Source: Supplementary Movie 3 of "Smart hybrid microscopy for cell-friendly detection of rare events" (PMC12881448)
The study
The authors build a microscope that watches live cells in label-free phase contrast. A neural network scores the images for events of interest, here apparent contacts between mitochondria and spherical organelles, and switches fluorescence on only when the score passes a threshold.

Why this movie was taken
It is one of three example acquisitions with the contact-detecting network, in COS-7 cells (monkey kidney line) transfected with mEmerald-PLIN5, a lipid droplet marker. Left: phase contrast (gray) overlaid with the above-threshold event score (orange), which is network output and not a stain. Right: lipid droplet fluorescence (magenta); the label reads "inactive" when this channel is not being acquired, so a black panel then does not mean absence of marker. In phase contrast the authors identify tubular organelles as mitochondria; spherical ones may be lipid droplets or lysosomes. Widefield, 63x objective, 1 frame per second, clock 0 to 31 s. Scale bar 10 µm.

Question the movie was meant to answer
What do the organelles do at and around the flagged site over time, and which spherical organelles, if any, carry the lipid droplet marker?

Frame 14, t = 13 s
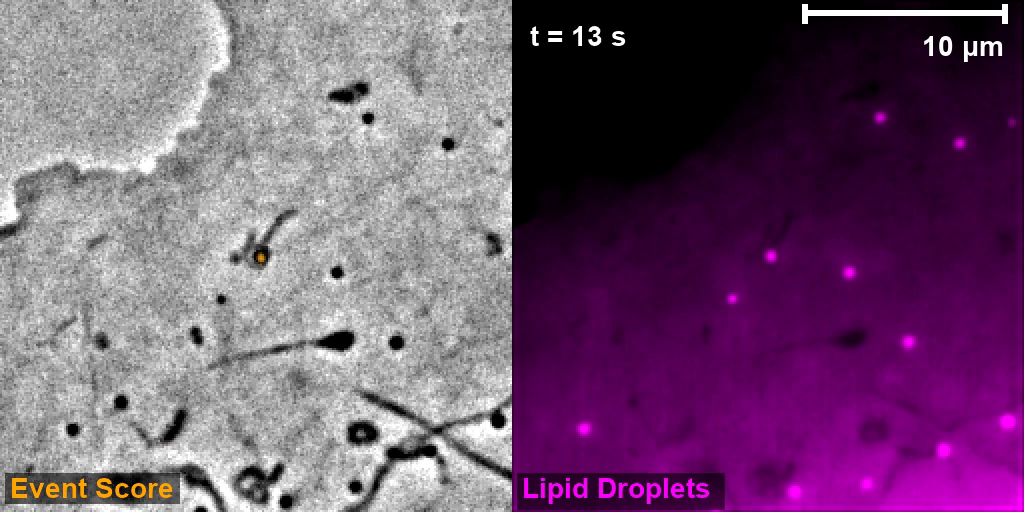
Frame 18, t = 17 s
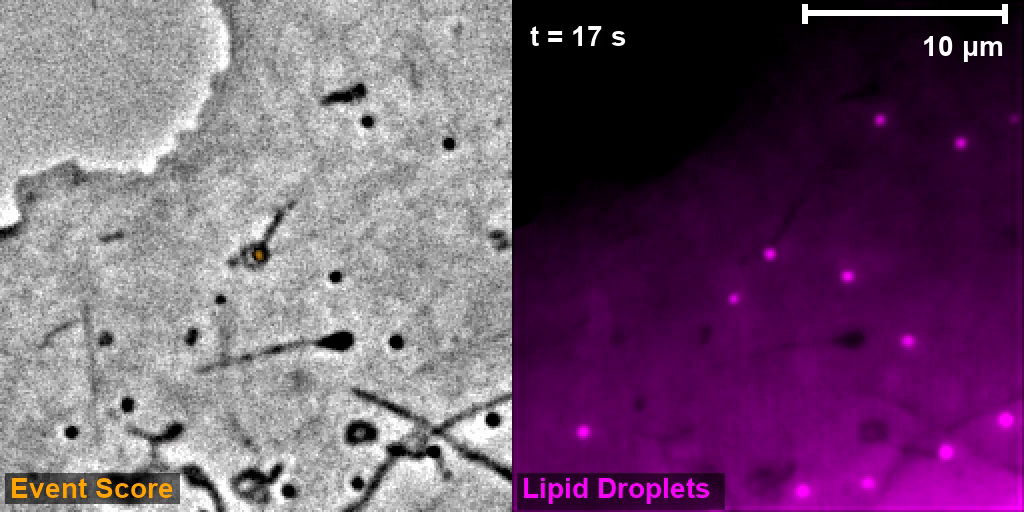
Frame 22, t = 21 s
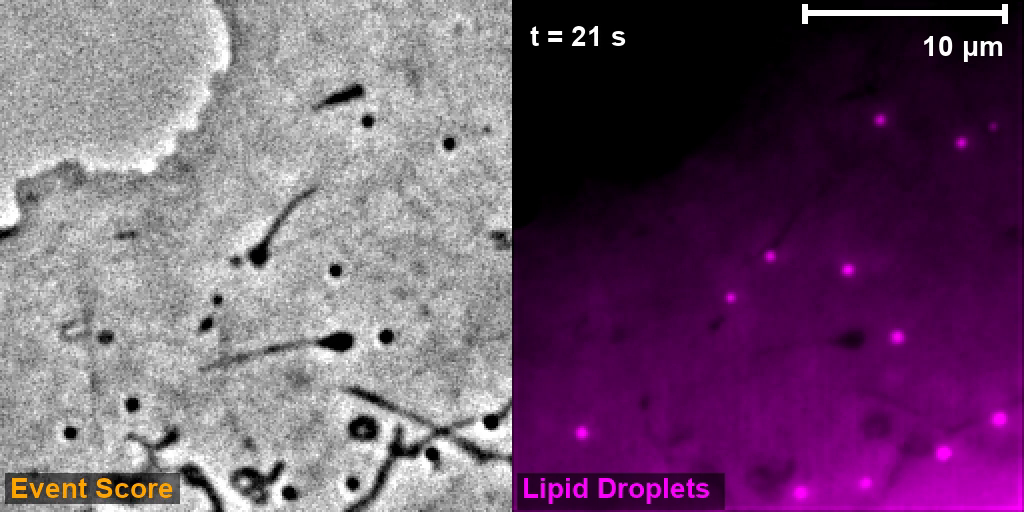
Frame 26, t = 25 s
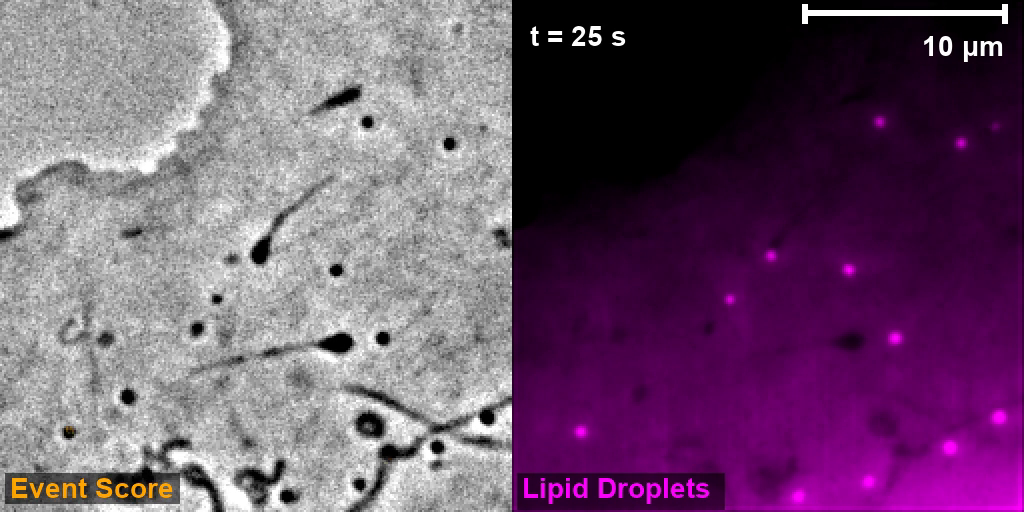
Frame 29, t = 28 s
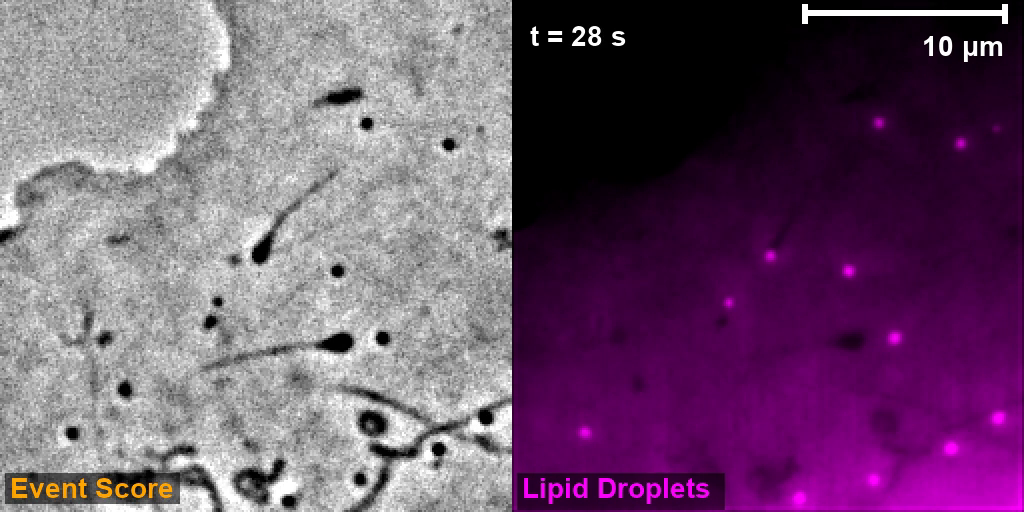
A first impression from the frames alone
A mitochondrion curls beside or around a droplet, collapses the loop and draws out a long arm while the droplet stays put. Seen: side arms disappear, a thin ring lies around or beside the droplet (about 14-18 s), and the ring collapses into a compact base by 21 s. The arm meanwhile lengthens by roughly 2 µm or more, while the PLIN5 spot drifts only about 0.1-0.2 µm. Established: motors can pull thin tubules from mitochondria, and PLIN5 can tether mitochondria to droplets. Inference: the droplet site may act as a mechanical anchor, with slack membrane from a loop feeding the extending arm. A droplet serving as a fixed point for mitochondrial remodelling would be more than passive lipid-exchange contact. Cytoskeletal confinement of both organelles would look the same.

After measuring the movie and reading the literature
Mitochondrial loop collapses and tail grows beside a droplet
In one event lasting about 20 seconds, a small mitochondrion touching a fat droplet closes a loop, rounds up and sends out a tail about twice as long as before while the droplet hardly moves, but whether the droplet actually holds it in place cannot be told from this movie.

In this one event a small forked mitochondrion touches one PLIN5-positive droplet, forms a loop beside it, loses the loop, rounds up and lengthens its arm. That sequence is real. Whether the droplet is a mechanical anchor is untested: I have one extending mitochondrion with a droplet, no measured extending mitochondrion without one, and no tether mutant.

Seen. From 12 to 17 s dark material surrounds most of the droplet at 0.6-0.8 µm from its centre, and it is gone by 21 s; three isolated droplets almost never show it. It is therefore not a phase halo. A separate ridge is resolved in less than half of all directions, so it is a loop or crescent, and widefield cannot say whether it encircles the droplet. A weak fluorescence shadow agrees. Another loop is present at 0-4 s. The arm shortens from about 3.6 to 3.0 µm and then reaches about 6.2 µm. The droplet shifts by 0.06 µm net.

Evidence on anchoring points both ways. The droplet is the second stillest of eight, and five of six isolated droplets move more, which favours some form of holding. But one isolated droplet is stiller, and another droplet that touches mitochondria in the same field moves almost four times as much. A neighbouring matchstick-shaped mitochondrion without a PLIN5 spot also has a fixed head, but its tail does not grow, so it is only a partial control. Droplet position does not follow arm length, which a stiffly held droplet would show too.

The loop could feed the arm, since dark area falls at the base and rises in the arm. But only about a quarter of the growth falls within the collapse, and almost half follows it.

The full sequence repeats in none of the five other movies opened. Movie 1 shows a mitochondrial end flipping beside a still droplet. In Movie 6 a looped, tailed mitochondrion exists before contact and is looped again after the sphere leaves. In Movie 4 a mitochondrial end extends and draws back with no droplet signal seen at it.

Supplementary Fig. 5b shows this event with the arm tip cropped; the text uses it only to identify the droplet. The nearest published result is body-and-tail mitochondria formed by tubule extension in COS-7, together with motor-driven tubulation. I infer the same process here. What is left as new is one case of it with a loop collapsing beside a droplet.

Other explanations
1) Droplet as mechanical anchor (about 0.15). For: contacted droplet is the second stillest of 8 (SD 0.054 µm); 5 of 6 isolated droplets move more (0.085-0.322); contacted droplets in Movies 1 and 2 are also still (per-axis SD <=0.08 µm); PLIN5 is a known tether. Against: 1 of 6 isolated droplets is stiller (0.043); a second droplet touching mitochondria in this field is mobile (0.201, net 0.39); in Movie 6 the sphere leaves; no relation between droplet position and arm length (r=-0.07), although a stiffly held droplet would also give none. Stillness could equally cause contact to last.
2) Loop slack feeds the arm (about 0.3 as a contribution). For: dark area from t=14 to t=31: base -0.76, left -0.11, arm +1.05 µm²; fastest growth overlaps loop loss. Against: only 0.94 of 3.8 µm is gained in the 18-21 s collapse, 1.2 µm at 15-18 s while the loop is still there (partly tip unbending), 1.7 µm after it; total area itself varies from 3.0 to 4.6 µm²; darkness balance fails.
3) Phase halo or overlay artefact (<0.05): isolated droplets lack the ring.
4) Ring is a separate organelle beside or over the droplet (about 0.1): cannot be excluded in widefield.
5) Cytoskeletal or ER confinement of both organelles (not separable from 1 here; fits the stiller isolated droplet and the matchstick).

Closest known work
Nearest, PMC10998583 (opened, passages): COS-7; spontaneous thin tubules leave a rounding body, body-tail mitochondria, tubules extend, retract or break; the growing tubule drags membrane from the body. Same: cell line, shape, rounding with tail growth. Left as new: a loop collapsing beside a PLIN5 droplet at the body, in one event.
PMC7478960 (opened, passages): COS-7 tubules rapidly extended and retracted by KIF5B on microtubules, mostly at ER contacts. Same: arm behaviour. Differs: no droplet at the base.
PMC7769837 (opened, passages): review separating dynamic from anchored droplet-mitochondria contacts. Same: stable attachment. Differs: oxidative tissue and isolation, not a fixed point for remodelling.
PMC8953689 (abstract only): PLIN5 anchors mitochondria to droplets.
PMC6881423 (listing only): anchoring in brown adipocyte differentiation.
PMC12881448: source paper, opened.

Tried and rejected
Integrated darkness as mass balance: base saturated and nearly constant while the sum rises from about 62 to 89; not used. First matchstick fluorescence sample was off the head, replaced by a centred one. Automatic peak list included label and scale-bar pixels; ignored. Tip tracing errs in single frames (t=15, t=24), so averages are given; the 15 s starting value used for the growth split is one such frame. Averaged radial profile was less clear than the angular test. I withdrew my earlier statement that the matchstick is a decisive control, because its tail does not grow.

